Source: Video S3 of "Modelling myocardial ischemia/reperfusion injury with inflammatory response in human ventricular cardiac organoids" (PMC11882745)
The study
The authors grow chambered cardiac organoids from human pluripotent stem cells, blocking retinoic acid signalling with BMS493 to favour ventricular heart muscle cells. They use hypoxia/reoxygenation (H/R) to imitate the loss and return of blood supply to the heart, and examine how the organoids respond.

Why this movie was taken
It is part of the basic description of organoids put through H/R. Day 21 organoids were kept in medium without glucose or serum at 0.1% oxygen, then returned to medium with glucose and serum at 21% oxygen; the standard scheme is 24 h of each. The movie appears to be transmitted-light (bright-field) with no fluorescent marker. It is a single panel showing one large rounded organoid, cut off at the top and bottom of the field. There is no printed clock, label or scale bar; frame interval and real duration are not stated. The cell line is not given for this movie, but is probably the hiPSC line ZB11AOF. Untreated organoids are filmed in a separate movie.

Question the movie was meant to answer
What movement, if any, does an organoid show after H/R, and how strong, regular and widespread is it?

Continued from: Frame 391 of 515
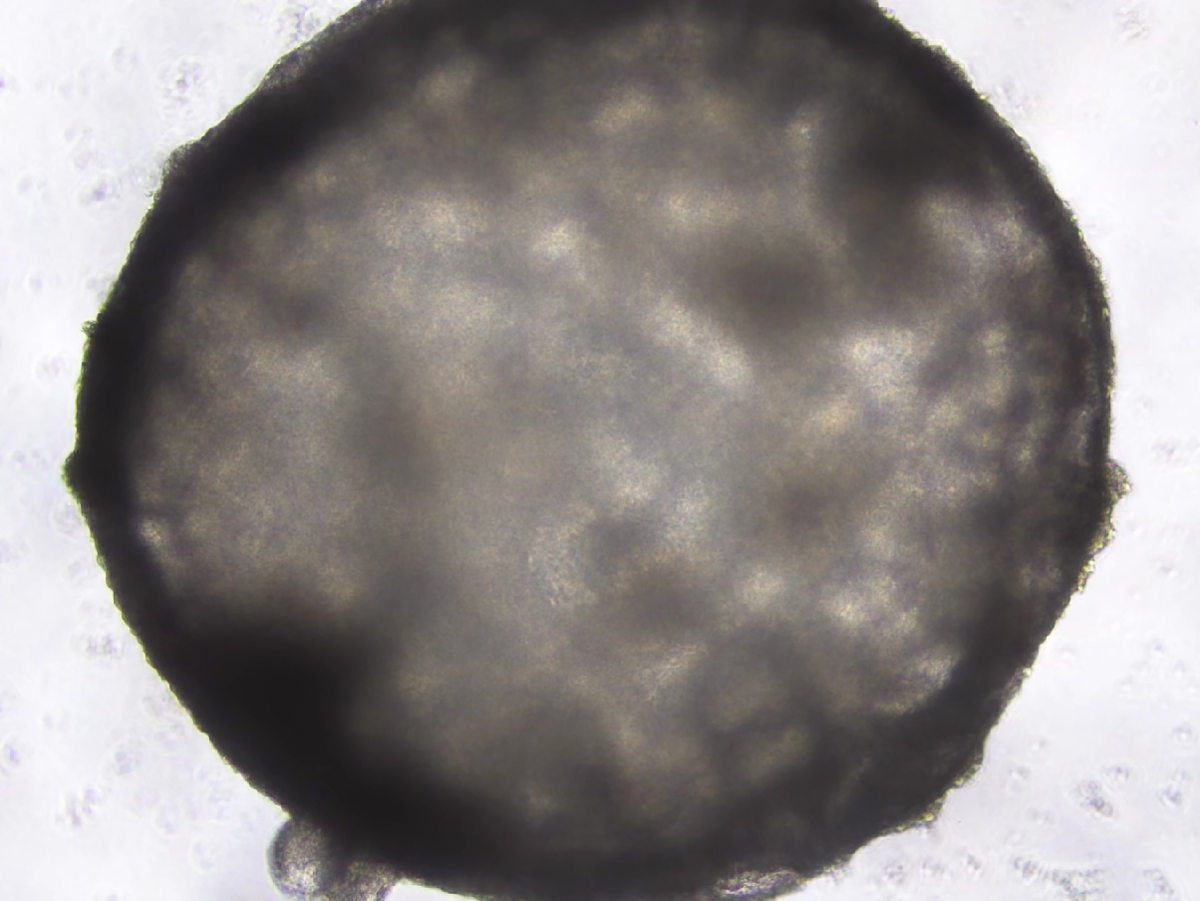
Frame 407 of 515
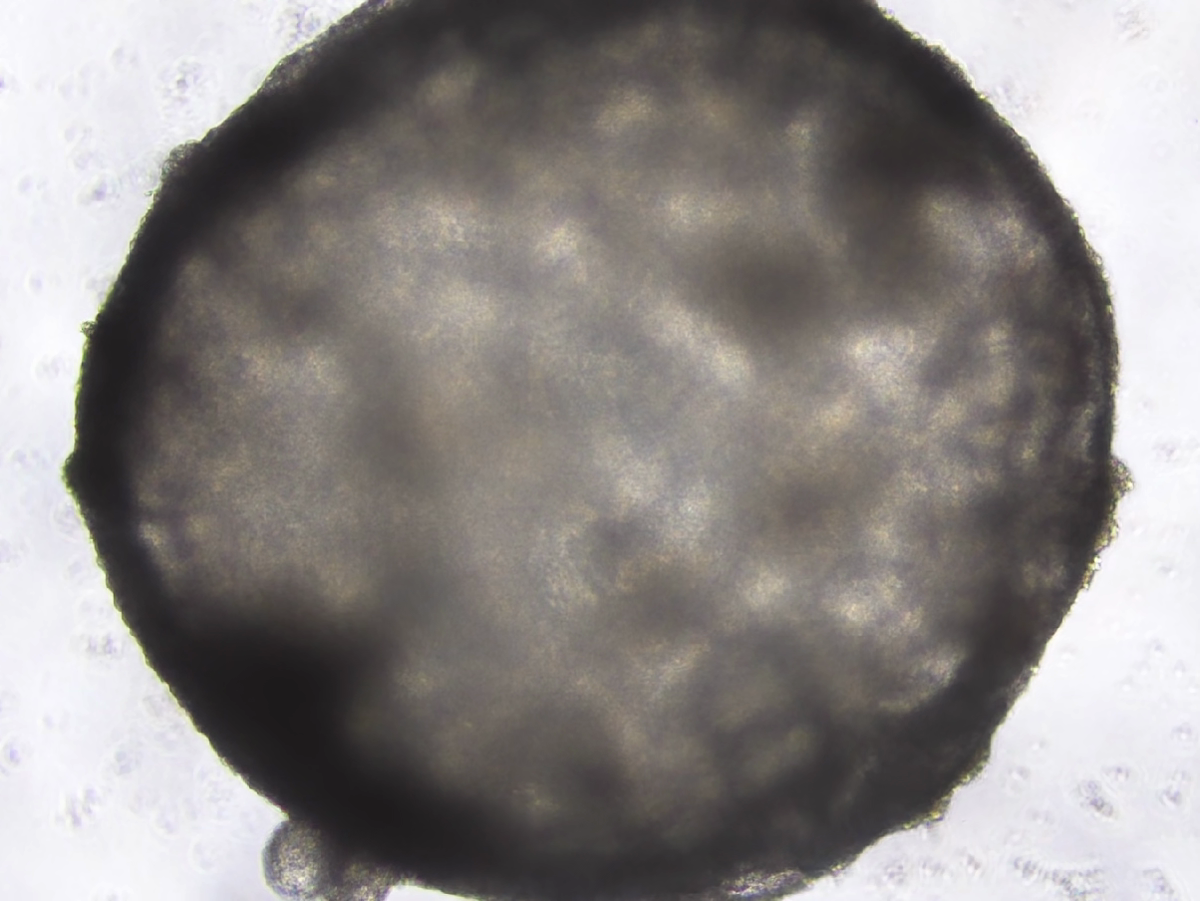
The organoid's muscle is relaxing from its third contraction, because the outward return has come within the predicted window. The wall opposite the dense mass rounds its innermost position, begins to ease outward around frame 400, and by frame 407 has recovered a quarter to a third of its travel. The bud and the lower wall are already back at rest, and the tissue beside the dense mass is half-way back.

Three inward strokes, each followed by return after a similar delay, make one repeatable cycle the best reading and lasting contracture unlikely. Calcium is probably falling enough for cross-bridges to detach and the stretched wall to recoil.

The return starts gradually and runs at about half the speed of the inward stroke, the usual order for heart muscle. The lower wall, which leads each contraction, is also the first to recover, so the cycle seems to begin and end there. Patches across the organoid take part, so more of the wall contracts than the most mobile margin alone, though tilting adds to their shift.

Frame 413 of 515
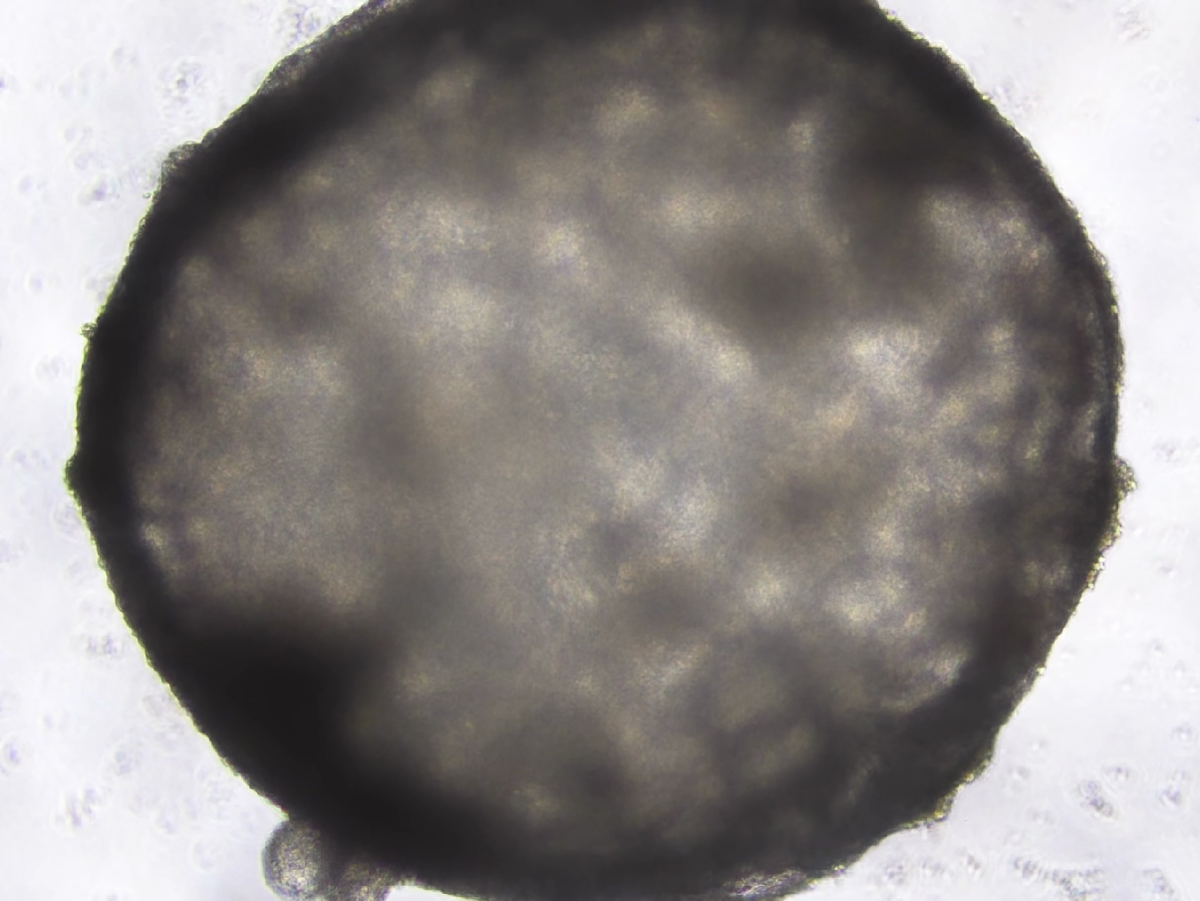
The organoid's muscle is in the fastest part of relaxation from its third beat. The wall opposite the dense mass and its attached cluster move steadily outward by about a third of the full stroke in these six frames, without reversing, and the mottled tissue inside follows, including the tissue beside the dense mass. Calcium is probably being taken up into the sarcoplasmic reticulum and pumped out of the cells, so cross-bridges detach quickly while the wall's matrix recoils.

The dense-side margin moves back inward by somewhat less than half as much, and the bud is already at rest. More than half of the movement is thus real widening of the organoid, and the remainder is the body sliding back.

The whole sequence of onset, peak and return now repeats three times, not just its onset. With about 170 frames between onsets, the next beat would be due after frame 540, beyond the end of the movie. The wall should therefore stay quiet once it has settled; another inward shift would break the regular rhythm.

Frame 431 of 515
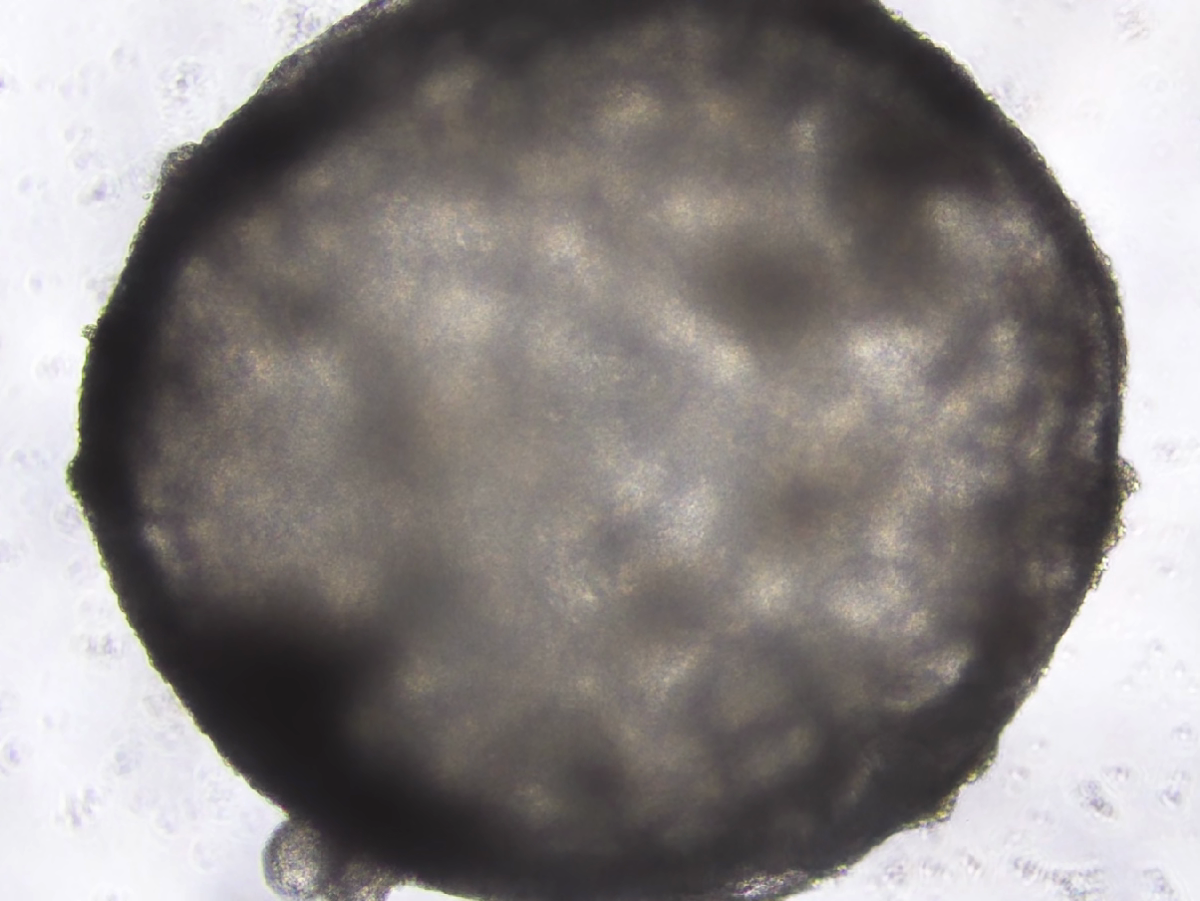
The organoid's muscle finishes relaxing from its third beat and is entering rest. The wall opposite the dense mass and its attached cluster move outward by roughly another third of the stroke, mostly in the first half of the interval, and are slowing to a creep by the end; the mottled tissue inside follows. The dense-side margin moves back inward by about half as much and the bud is still.

The width has recovered most of its loss by about frame 422, so real lengthening of the wall ends first and the later creep is mainly the whole organoid sliding back. The first part fits the last calcium being cleared while the wall recoils; the later part would look the same in a passive body settling in viscous medium, so it does not measure calcium handling or show that H/R impaired it.

No new inward shift has appeared, so the expected quiet phase holds so far.

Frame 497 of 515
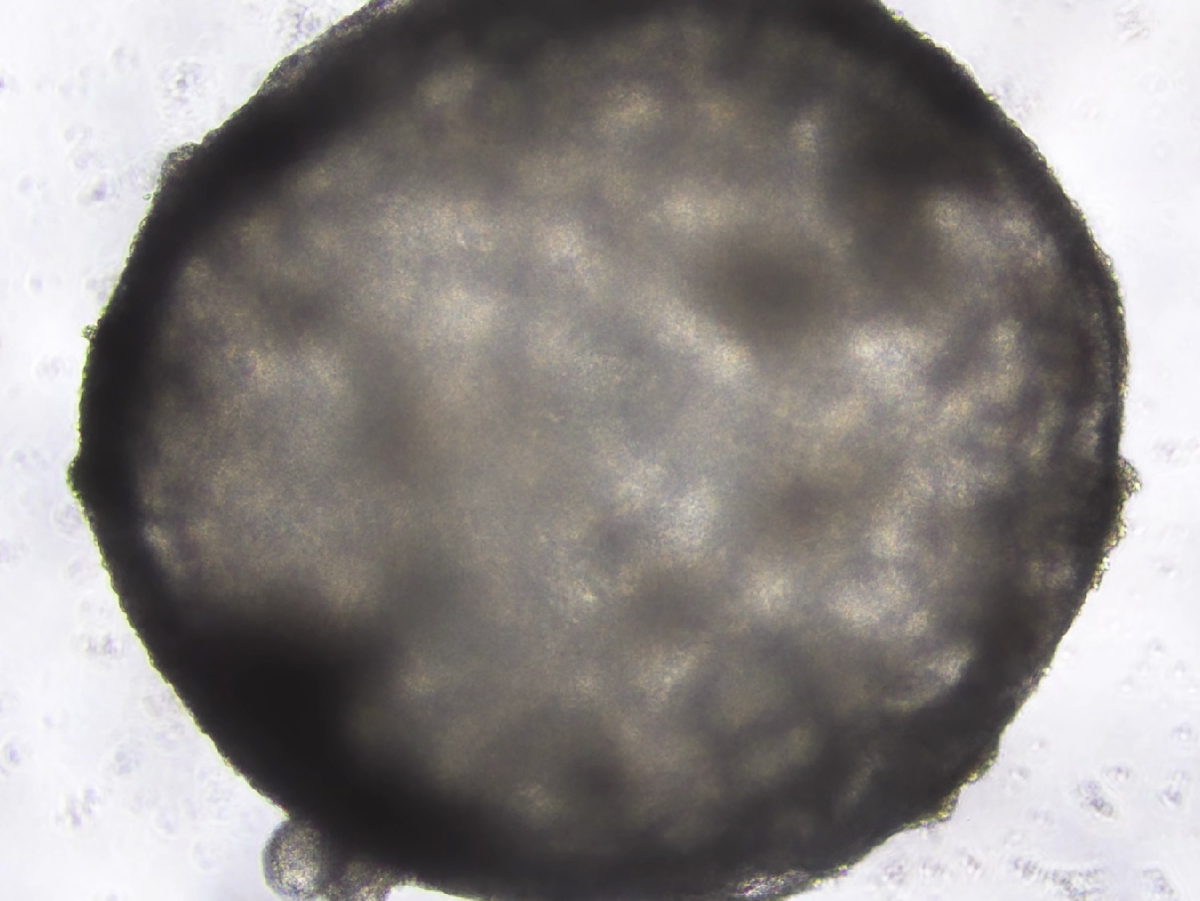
The organoid's muscle is at rest, as a steady rhythm of about 170 frames predicted. The wall opposite the dense mass, its attached cell cluster and the mottled tissue inside stay in place apart from a barely traceable outward creep. The dense-side margin creeps inward by almost as much, so the organoid is settling as a whole rather than lengthening. Earlier inward positions lasted about 35 frames, so another beat of that kind would have shown here.

This third long quiet phase argues against extra beats from competing pacemaking sources and against progressive contracture. Calcium is probably at its diastolic level, with the sarcoplasmic reticulum loaded while pacemaking cells drift slowly back towards threshold, though neither is visible.

Three onsets give only two intervals, however, and without a real time scale the rate cannot be given in beats per minute, nor can the slowness be attributed to injury from this movie alone.

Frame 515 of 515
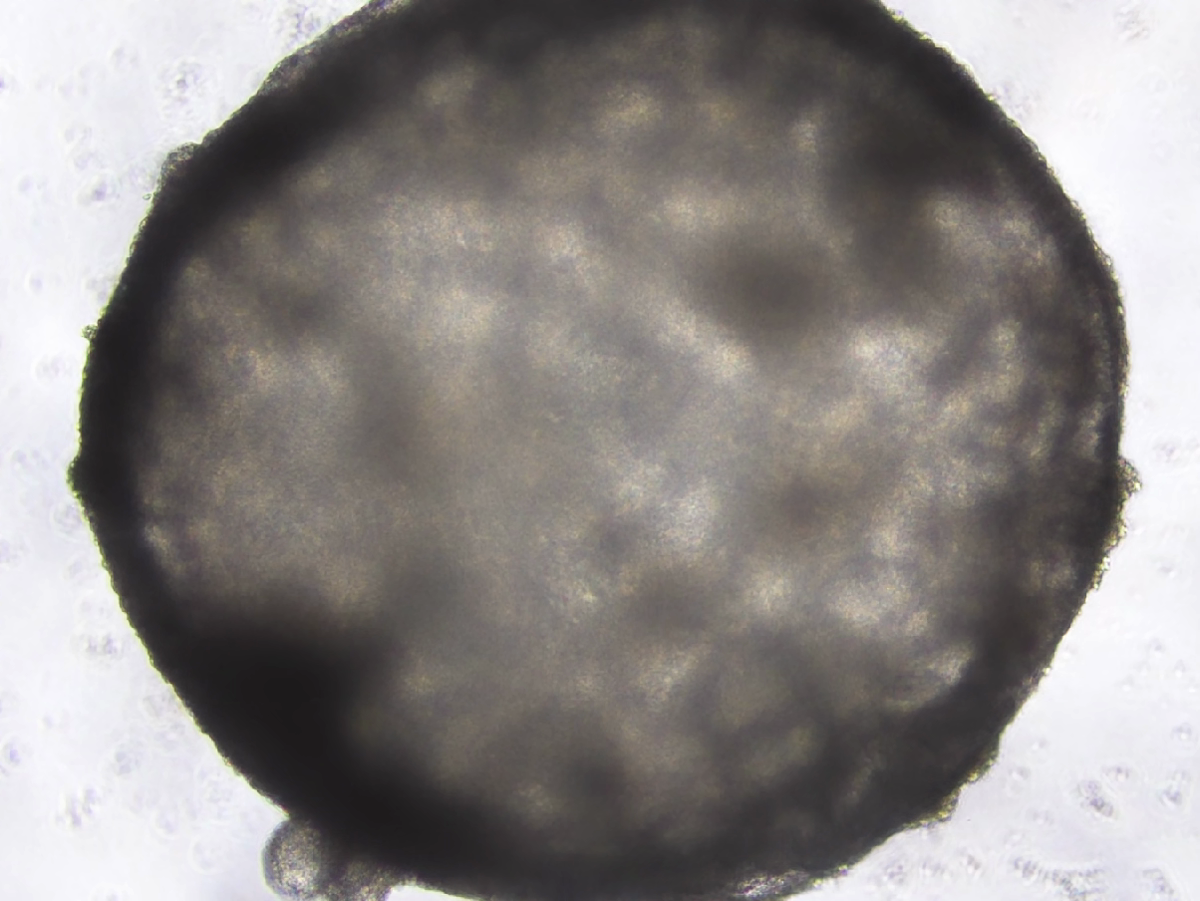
The organoid's muscle stays at rest to the end of the movie: the wall opposite the dense mass, its attached cell cluster and the mottled tissue inside hold their positions, with hardly any further drift. The slow settling of the previous interval has all but ended, leaving the outline where it lay before the first beat, so the wall is probably at its full diastolic position.

About 110 frames have passed since the third outward return, while the two earlier rests lasted roughly 130 to 140. The quiet therefore argues against early extra beats, but it cannot show that a fourth would come on time, so the steady rhythm rests on two intervals only. Pacemaking cells are probably still drifting towards threshold, though a source that had stopped firing would look the same here. The intact, relaxed wall also gives no sign of contracture building up over three cycles.

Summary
This hollow ball of human ventricular-type heart muscle still beats after H/R, probably from one spontaneous pacemaking source. In heart muscle generally, an action potential spreads through gap junctions, calcium release drives sarcomere shortening, and ATP-dependent calcium removal allows relaxation; bright-field shows only the resulting movement. Three nearly identical contractions begin at about frames 27, 203 and 372. Each time the lower flank leads by one to three frames, the rest of the wall follows, the inward stroke rounds off about 20 frames after onset, and the wall returns at about half the inward speed. The wall opposite the dense mass moves 1.2% of the organoid's width and the lower flank 1.6%; the width itself narrows by 0.9–1.2%. The bud and the lower flank approach each other by about 3% of their separation, and tissue beside the dense mass shifts even further than the outline. So real shortening is present, although the organoid also shifts or tilts towards the dense side. The outline returns almost exactly to its starting position, without visible break-up or lasting contracture.

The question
Largely answered for this one organoid. It does move after H/R, in three full contraction-relaxation cycles with stillness between them. Strength: about 1% narrowing. In the authors' movie of a BMS493 organoid without H/R, the most mobile wall moves 2–2.5% of the width and the width narrows by 1–2%, so the treated organoid is weaker, in line with the authors' caption of weakened beating. Regularity: onsets are about 176 and 169 frames apart, only two intervals; the untreated organoid beats about every 88 frames. Spread: movement reaches much of the visible tissue, but the cropped poles hide the rest. The rate comparison holds only if both movies have the same frame interval, which is not stated, and one organoid per condition cannot prove that H/R is the cause. In other work, hypoxia-reoxygenation cut the force of human engineered heart tissue to about 55% (PMC7565486), and sarcomeres became disorganised although beating rate returned close to baseline (PMC7893031), so weaker contraction is a more expected after-effect than slow rhythm.

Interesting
First, each contraction is long. The most mobile wall stays beyond half of its stroke for about 35 frames, against about 13 in the untreated movie, and takes about 10 frames rather than 4 to shorten. Set against each movie's own beat interval, the difference shrinks to about 20% versus 15%, so much of it could come from different recording rates. A prolonged action potential or slow calcium removal is possible; confidence is low. Timed voltage and calcium imaging would decide.

Second, the lower flank starts each beat and the lower wall is the first to recover, while tissue beside the dense mass moves later and furthest. I am fairly sure of this order because it repeats three times. It may show a fixed pacemaking site and slow spread; in heart muscle cell sheets, conduction stayed slower than baseline after reoxygenation (PMC9792238). A mechanical pull from the first region to shorten would look similar. Optical mapping, with troponin and connexin 43 staining around the dense mass, would test this.

Third, the slow creep after each return is mostly not relaxation: both margins drift the same way after the width has recovered, so the whole organoid is sliding back. Confidence is fairly high for the drift and low for what holds the organoid in place; embedding it or imaging it in 3D would separate sliding from recoil.

